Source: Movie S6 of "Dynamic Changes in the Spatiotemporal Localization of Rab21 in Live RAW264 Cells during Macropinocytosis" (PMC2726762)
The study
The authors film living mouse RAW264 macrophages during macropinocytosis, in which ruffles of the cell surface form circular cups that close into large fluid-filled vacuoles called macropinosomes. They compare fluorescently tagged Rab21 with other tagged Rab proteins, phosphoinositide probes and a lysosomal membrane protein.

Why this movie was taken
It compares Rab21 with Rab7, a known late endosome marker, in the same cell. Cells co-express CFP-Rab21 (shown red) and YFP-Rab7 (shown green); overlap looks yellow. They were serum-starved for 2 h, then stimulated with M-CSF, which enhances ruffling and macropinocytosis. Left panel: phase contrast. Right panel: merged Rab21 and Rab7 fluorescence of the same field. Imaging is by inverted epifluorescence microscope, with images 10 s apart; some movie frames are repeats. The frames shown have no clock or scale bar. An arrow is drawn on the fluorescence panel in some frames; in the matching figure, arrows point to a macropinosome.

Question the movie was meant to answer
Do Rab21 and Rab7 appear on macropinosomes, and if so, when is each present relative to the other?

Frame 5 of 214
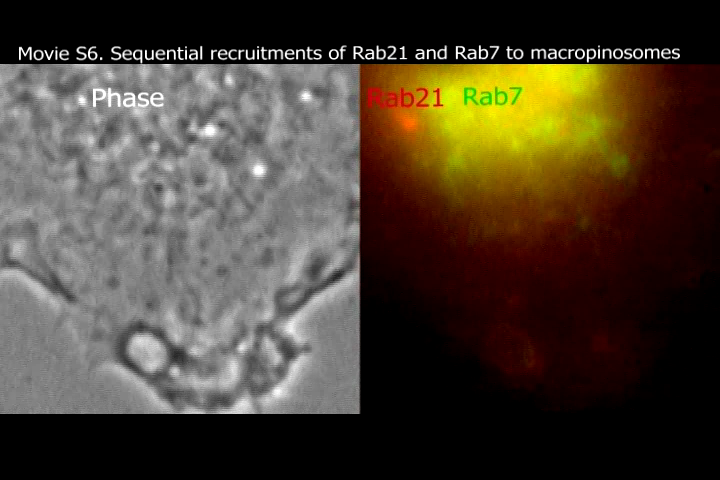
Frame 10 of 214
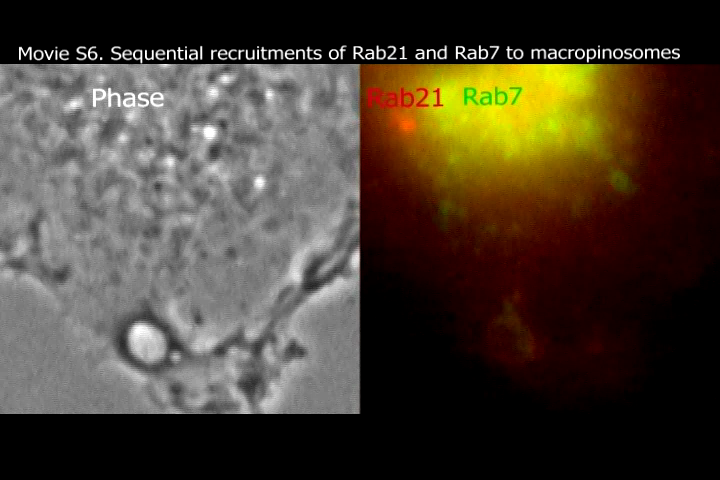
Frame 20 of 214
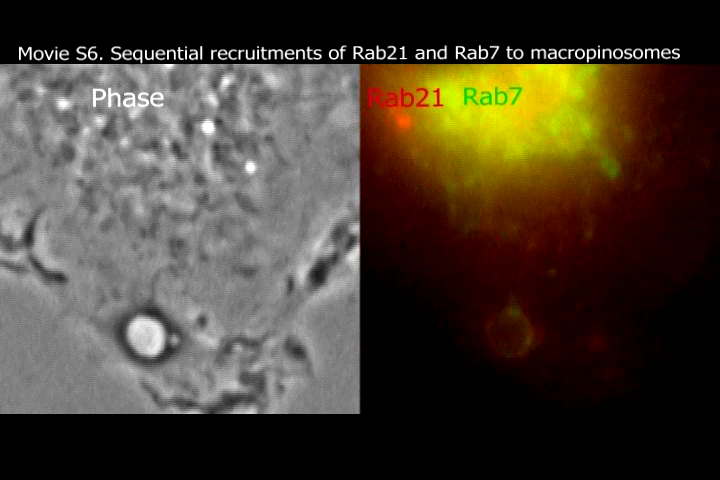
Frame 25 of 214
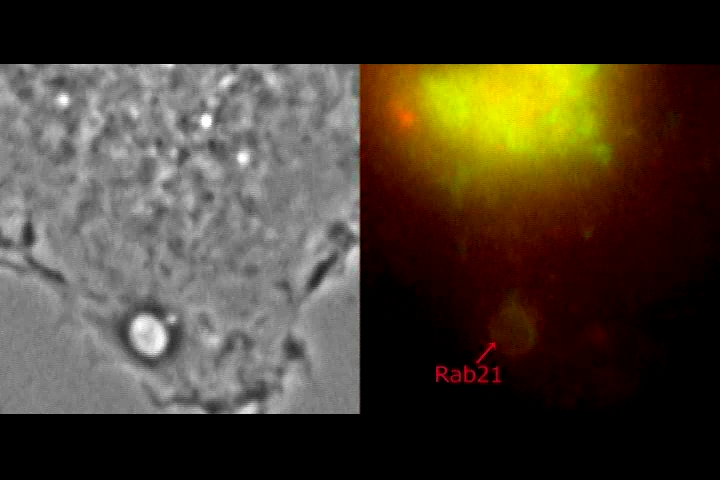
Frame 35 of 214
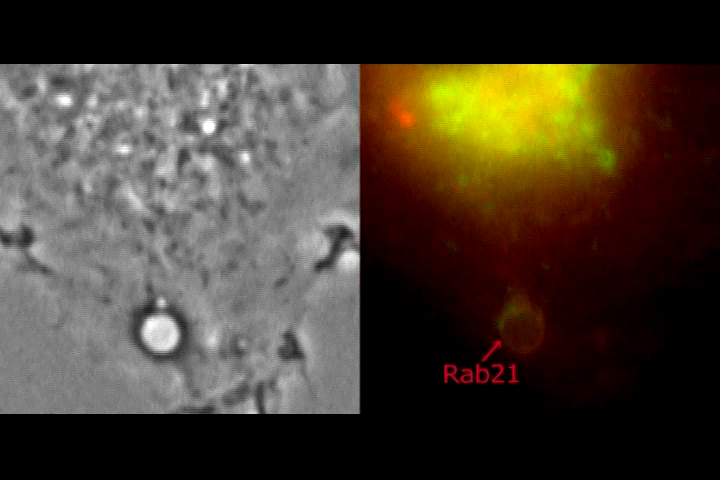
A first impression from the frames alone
Rab7-bearing membrane is already at one side of the vacuole when the Rab21 coat first resolves. Seen: an inward-pointing mixed-signal patch lies against the vacuole at 10-13, one or two exposures after it appears. By 20 Rab7 lines one half while Rab21 runs round the whole rim. Known: early-to-late Rab conversion is often drawn as one Rab replacing another. Inference: Rab7 may first come as a local contact with late endosomes and only later as a full coat, so the sequence describes dominance rather than first arrival. Pooled cytosol in the thick collar or CFP-to-YFP bleed-through could contribute, but the two signals differ in distribution round the rim.

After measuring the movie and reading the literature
Early Rab7 beside one new macrophage vacuole
In one vacuole of one macrophage, the late-endosome marker Rab7 is detectable on the inward side while Rab21 already outlines the whole vacuole, but the movie's black level is set so high that it cannot show whether Rab7 really started on only one side.

The main test went partly against the finding. Most of the green (Rab7) panel is cut to black. When an even Rab7 coat is simulated on the measured haze and cut at the same level, it looks just as one-sided as the movie at exposures 3 and 4. So the movie does not show that Rab7 began on one side. Tests still needed and impossible here are unclipped channels, a single-label bleed-through control, a volume marker and a closure reporter.

What survives is narrower: in 1 of 1 macropinosome, in 1 cell, Rab7 signal lies at the inward side while Rab21 already surrounds the vacuole. From frames 10-24 the inward green excess is 1.25-1.85 times the red excess, against an upper bound of 0.39 for bleed-through. A mixed, inward-pointing tail is visible. At exposure 5 Rab7 is rather more one-sided than an even coat predicts, chiefly because the inward-left and left sides are dark. A clear local Rab7 maximum exists by exposures 14-15, where the authors' own arrow points.

Measurements against the reading: on an arrow-free frame the two channels correlate at 0.81, not the 0.08 first obtained from an arrow-contaminated frame; outward green at exposures 3-5 never exceeds the bleed-through bound; the fold side lacks excess at the highest matched red in exposure 3; and the start time is unsafe because of the jump before exposure 2.

Mechanism is untested. No other movie carries Rab7. An inward Rab21 streak or patch occurs in 2 of 3 movies opened: S7, near a Lamp1 streak, and S5, with Rab5. S1 shows no consistent inward pole, nor do the Fig 5 insets. The patch contains Rab21, so it may be an early or mixed endosome, a late endosome or a tubule of the vacuole. A small satellite vesicle moves in step with the shifting Rab7 maximum, which may be contact or rotation.

The paper already says Rab7 is "faintly seen" on early Rab21-rich macropinosomes, and Fig 6 shows an inward Rab7 cluster at 300 s without comment. The nearest opened paper, PMC8980073, shows Rab7 vesicles gathering at and fusing with new macropinosomes in Dictyostelium, with a similar report in human cells. At most, an inward-pole arrangement in one macrophage vacuole is left as new.

Verdict: early overlap is likely and already reported; a one-sided start is unproven; "dominance rather than first arrival" cannot be decided from this movie.

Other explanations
1) Even faint Rab7 coat made one-sided by black-level clipping (about 30%). For: simulation matches exposures 3 and 4. Against: at exposure 5 the 135 and 180 deg sectors are darker than predicted (4 vs 23, 4 vs 15); exposures 14-15 show a true local maximum. This would still mean early Rab7, so it removes the patch, not the overlap.
2) Cytosolic Rab7 in the thick inward collar (about 15%). For: red-green correlation 0.81-0.86; dark phase collar. Against: matched-red excess inward. No cytosolic volume marker exists, so this cannot be tested here.
3) CFP bleed-through (about 5%). For: only GFP/CFP crosstalk is described as checked; outward signal never exceeds the bound at exposures 3-5. Against: inward ratio 1.25-1.85 vs at most 0.39. No single-label control available.
4) Rab7 at a small phase-bright satellite vesicle, or rotation of the vacuole (about 5% as sole cause). For: satellite moves from -28 to 100 deg over exposures 3-9 while green falls at 0 deg (19, 16, 30, 28, 15, 12, 15) and rises at 135 (4, 8, 7, 12, 27, 41, 42). Against: the 90 deg lobe precedes its arrival. One event only.

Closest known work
PMC8980073 (passages opened; nearest): in Dictyostelium, small Rab7A macropinosomes surround Rab5A macropinosomes from about 25-30 s after closure and fuse; similar RAB5/RAB7 association and fusion in HT1080 cells. Same: Rab7 membrane present locally before the full coat. Differs: Rab5 not Rab21, many vesicles, fusion tested. Left as new here: at most an inward-pole geometry in one RAW264 vacuole, unproven.
PMC13143211 (passages opened): Rab7A endosomes cluster round Dictyostelium phagosomes from about 30 s and appear to fuse. Differs in organelle and species.
PMC4179697 (passages opened): review stating Rab21 is recruited to Rab7-positive maturing macropinosomes in RAW264, and precedes Rab7. No geometry.
PMC8325962 (abstract only): tubulating macropinosome subdomains, relevant to the tubule rival.
PMC2726762 (source; passages and Figs 5-8 opened).

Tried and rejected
Ring fits of a check at frames 23-53 and 88 are contaminated by drawn arrows; the earlier claim of red polarity 0.02 and correlation 0.08 at exposure 5 is withdrawn and replaced by arrow-free frame 22. The earlier claims that faint Rab7 circles most of the rim by exposure 5, and spreads in about 20 s, are withdrawn: outward signal there is within the bleed-through bound. Earlier G/R values without green-haze subtraction (2.1-2.3) are replaced by 1.25-1.66. The clipping model assumes green haze follows red haze, fitted on unclipped distant pixels, so it is approximate. Channels share fine luminance through compression, so only sectors are used. Satellite detection after exposure 11 unreliable. Red lettering as crosstalk control too small (8-24 pixels).

